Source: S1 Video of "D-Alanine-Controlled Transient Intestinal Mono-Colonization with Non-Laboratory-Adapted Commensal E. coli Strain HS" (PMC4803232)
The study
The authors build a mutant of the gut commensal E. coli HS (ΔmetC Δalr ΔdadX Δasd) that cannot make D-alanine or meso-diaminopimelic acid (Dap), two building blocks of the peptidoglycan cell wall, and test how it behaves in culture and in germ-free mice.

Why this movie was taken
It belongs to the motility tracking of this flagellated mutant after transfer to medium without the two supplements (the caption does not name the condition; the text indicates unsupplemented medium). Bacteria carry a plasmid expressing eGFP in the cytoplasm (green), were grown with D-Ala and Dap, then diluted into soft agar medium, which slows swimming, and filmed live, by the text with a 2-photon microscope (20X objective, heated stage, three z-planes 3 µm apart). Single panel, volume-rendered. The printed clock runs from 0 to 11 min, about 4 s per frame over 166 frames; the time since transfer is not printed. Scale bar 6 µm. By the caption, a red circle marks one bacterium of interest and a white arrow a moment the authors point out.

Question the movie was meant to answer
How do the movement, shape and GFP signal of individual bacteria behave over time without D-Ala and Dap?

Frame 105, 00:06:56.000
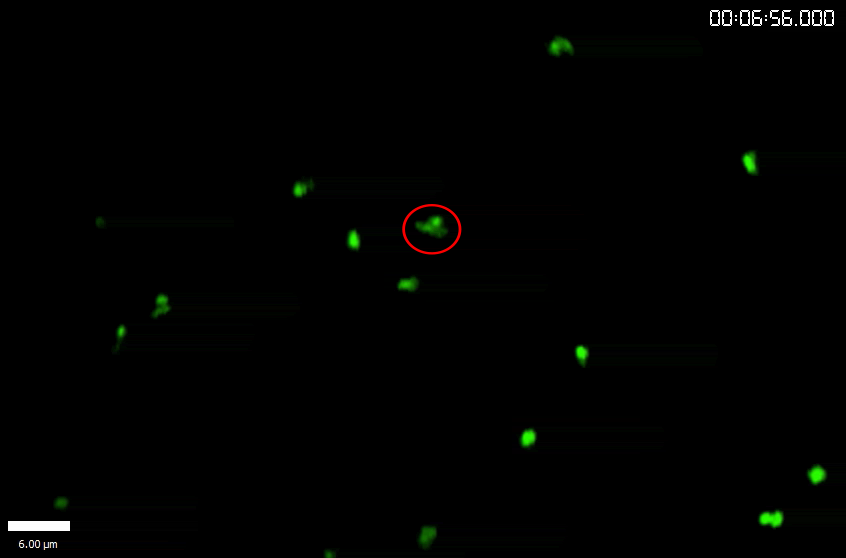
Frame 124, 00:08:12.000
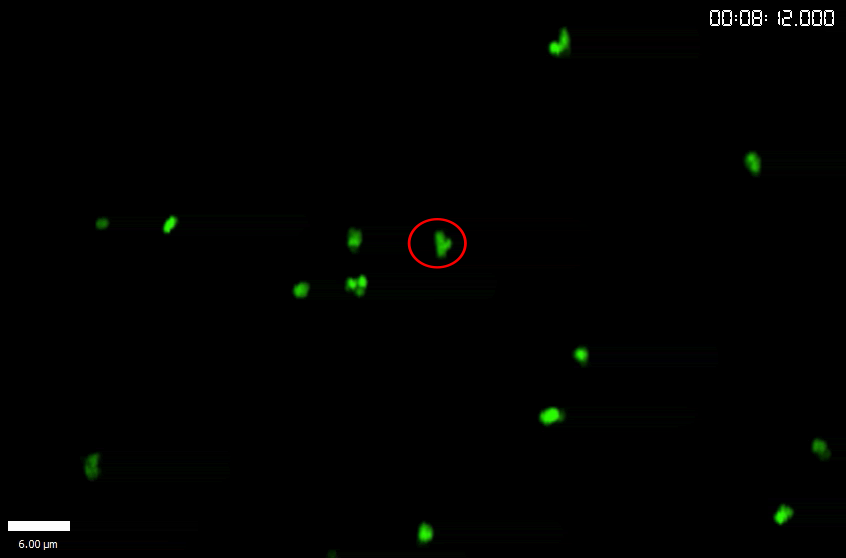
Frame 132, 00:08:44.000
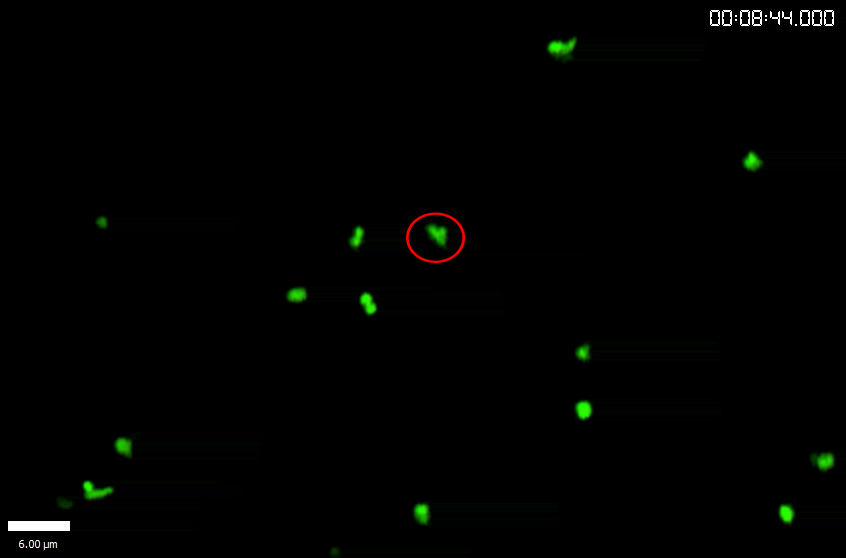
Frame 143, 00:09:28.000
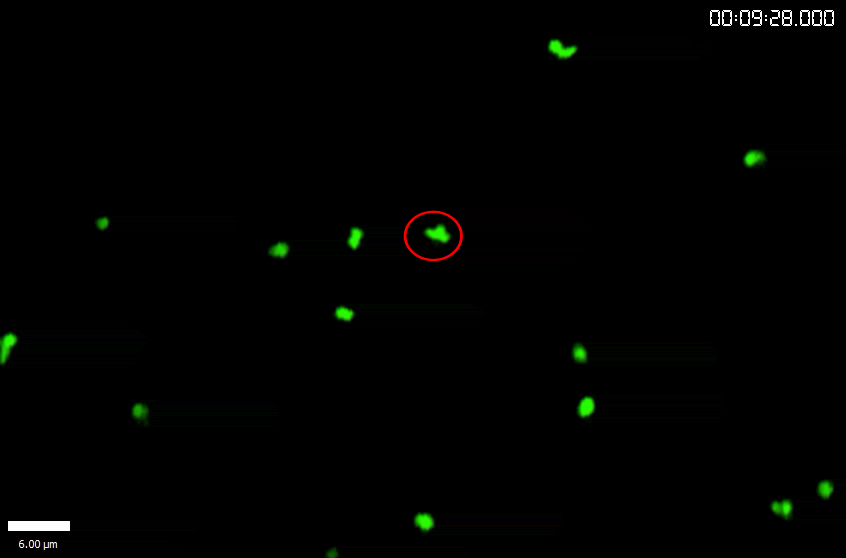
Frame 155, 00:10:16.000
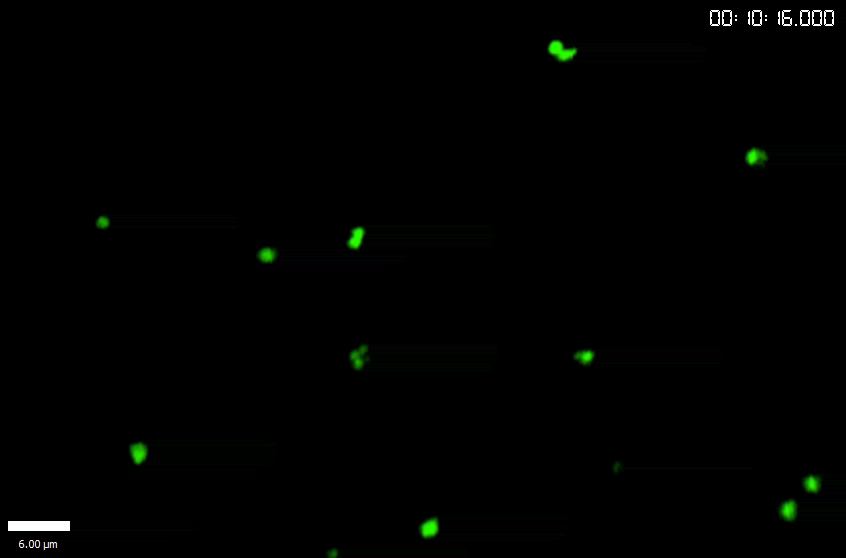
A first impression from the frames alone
The held cell's Y, T and tripod outlines may be a pivoting rod caught once per focal plane, meaning its motor is still on. Seen: for nearly three minutes the cell has forked or three-armed outlines that rearrange around almost the same point. The count usually stays at two or three arms, and the volume has three z-planes. Established: a cell held by a flagellum or snagged at one end can rotate or pivot when its motors run. Inference: if the planes are scanned in turn, one straight rod turning about a pivot would be projected as up to three arms sharing a vertex, without any bulge or branch. This would make the supposed deformity a sign of motor activity. A contrast makes the case worth testing: the right-of-centre cell loses most of its lobes after settling at about 06:52, while the circled cell keeps them. The circled cell is therefore still actively turning, or is truly misshapen or paired.

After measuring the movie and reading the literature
A held, forked bacterium: bulged more likely than spinning
One wall-starved E. coli (1 of 1 followed to its death) shows a two- or three-lobed outline for almost three minutes before bursting; its lobes keep their rough directions and sizes, which argues against a freely spinning rod and favours a truly bulged cell, but a short rod rocking in place is not excluded.

The tests that would settle this, separate focal planes, fast imaging and stopping the motors, cannot be run on the published film. What follows concerns 1 of 1 cell.

E. coli deprived of D-alanine and diaminopimelate cannot build wall, and some bulge and burst. The circled cell is the authors' example. The first reader asked whether its forked outline in the last three minutes is a straight rod, pivoting under motor power and caught once per plane.

The outlines are real. From frame 106 to 148 the cell is held and shows three arms in 72% of 43 frames, whereas still neighbours rarely do. Plane mixing is also real in this film: one fast cell can appear as two or three copies, and the circled cell is fragmented in 11 of 82 mobile frames, but in 0 of 43 held frames.

Simulations with the same measurements narrow the choice. A freely turning rod is disfavoured: arms occupy the same three sectors in 65% of held frames, against 20-36% on average for free rotation. A short rod, 2.2 µm, rocking ±45° about its end is harder to dismiss. It reproduces the arm count, directions, lengths and area and the correlations between arms. Two measures speak against it: the real outline varies less in area (CV 0.064 against 0.078-0.144 in all rod runs), and the same arm is longest, and the same shortest, in 86% of frames, against 52% and 47%. It would also require a rod much shorter than the 3.7 µm seen at frame 10, unless tilted. A rolling rod with a side bulge does better on area in one of two shapes, yet predicts tighter correlations than observed and less constant shortest arm, so it is not a full fit either.

Independent evidence tips the balance. Fig 3C shows a forked bulged cell in GFP with phase contrast, and Fig 3A a round protrusion beside a rod-shaped wall. Fig 3D and 3E show this cell and its held phase, and the text reports arrest about 3 min before lysis. All signal disappears between frames 148 and 149.

I therefore put a truly bulged cell at about 65%, a rocking rod at 20% and a freely turning one at 3%. The held cell rocks 17-24° per 4 s, still neighbours 5-14°; this may be motors or thermal motion. The observation is confirmed and already pictured by the authors; the motor reading stays untested.

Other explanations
1. Short rod rocking through a limited angle, one copy per plane: about 20%. For: matches several outline measures; plane mixing is real for moving cells. Against: area varies too little and arm rank is too constant; needs a rod of about 2.2 µm, whereas this cell measured 38 px (3.7 µm) at frame 10 and 37 px at frame 55, though 26 px at frame 57 (tilt can shorten it); Fig 3C. Rods of 2.7 and 3.5 µm rocking ±45° give arms or areas too large.
2. Rod turning freely (motor-driven, the reader's strong form): about 3%. Against: sector occupancy and persistent directions.
3. Two attached cells, or a dividing pair: about 8%. For: lobes. Against: area similar to the single rod (364 against 403 px) and all signal lost in one frame. A pair sharing cytoplasm is not excluded.
4. Rendering artefact: about 4%. Against: still neighbours in the same frames rarely show three arms.
Motor state under any of these: cannot tell. The held cell rocks 17-24° rms per 4 s, still cells 5-14°; thermal motion on a loose tether could do the same.

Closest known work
PMC4803232 (source, opened): same cell and same held phase, read as bulging, arrest and autolysis. It is the nearest result.
PMC8372035 (passages opened): E. coli bulge and lyse under cephalexin, with a mechanical model. Same shape change and death; different cause, and the passages retrieved do not treat motility.
PMC10381017 (abstract only): tethered E. coli used to read motor state under silver; different stress.
Left as new: only a caution about reading the shapes of moving cells in this rendered stack, and the excess rocking of one held cell. Ten searches at most were allowed; nine were used, so absence in print is not shown.

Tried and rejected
- Withdrawn from my first version: the arm correlation as evidence against a pivoting rod. Its null used independent arms about fixed means; a rocking short rod gives similar correlations.
- Withdrawn: arm length as a general argument. It excludes a 3.7 µm rod turning about its end, not a shorter or tilted rod.
- Rotation matching: simulated pivoting rods score 0.90-0.99, overlapping the observed values.
- Gap spread between arms: similar in the mobile phase and in simulations. Mobile three-arm frames also have nearly the same arm lengths (13.7, 10.9, 10.4 against 13.5, 11.0, 9.7 px), so these do not mark the held phase.
- Area or summed signal in two- against three-arm frames: no clear difference (358 against 368 px; 50,320 against 48,680).
- Arm brightness: saturated rendering, not used.
- Aspect ratio against orientation: r = -0.41.
- Neighbour sheets in a check were mis-centred and redone in a check.

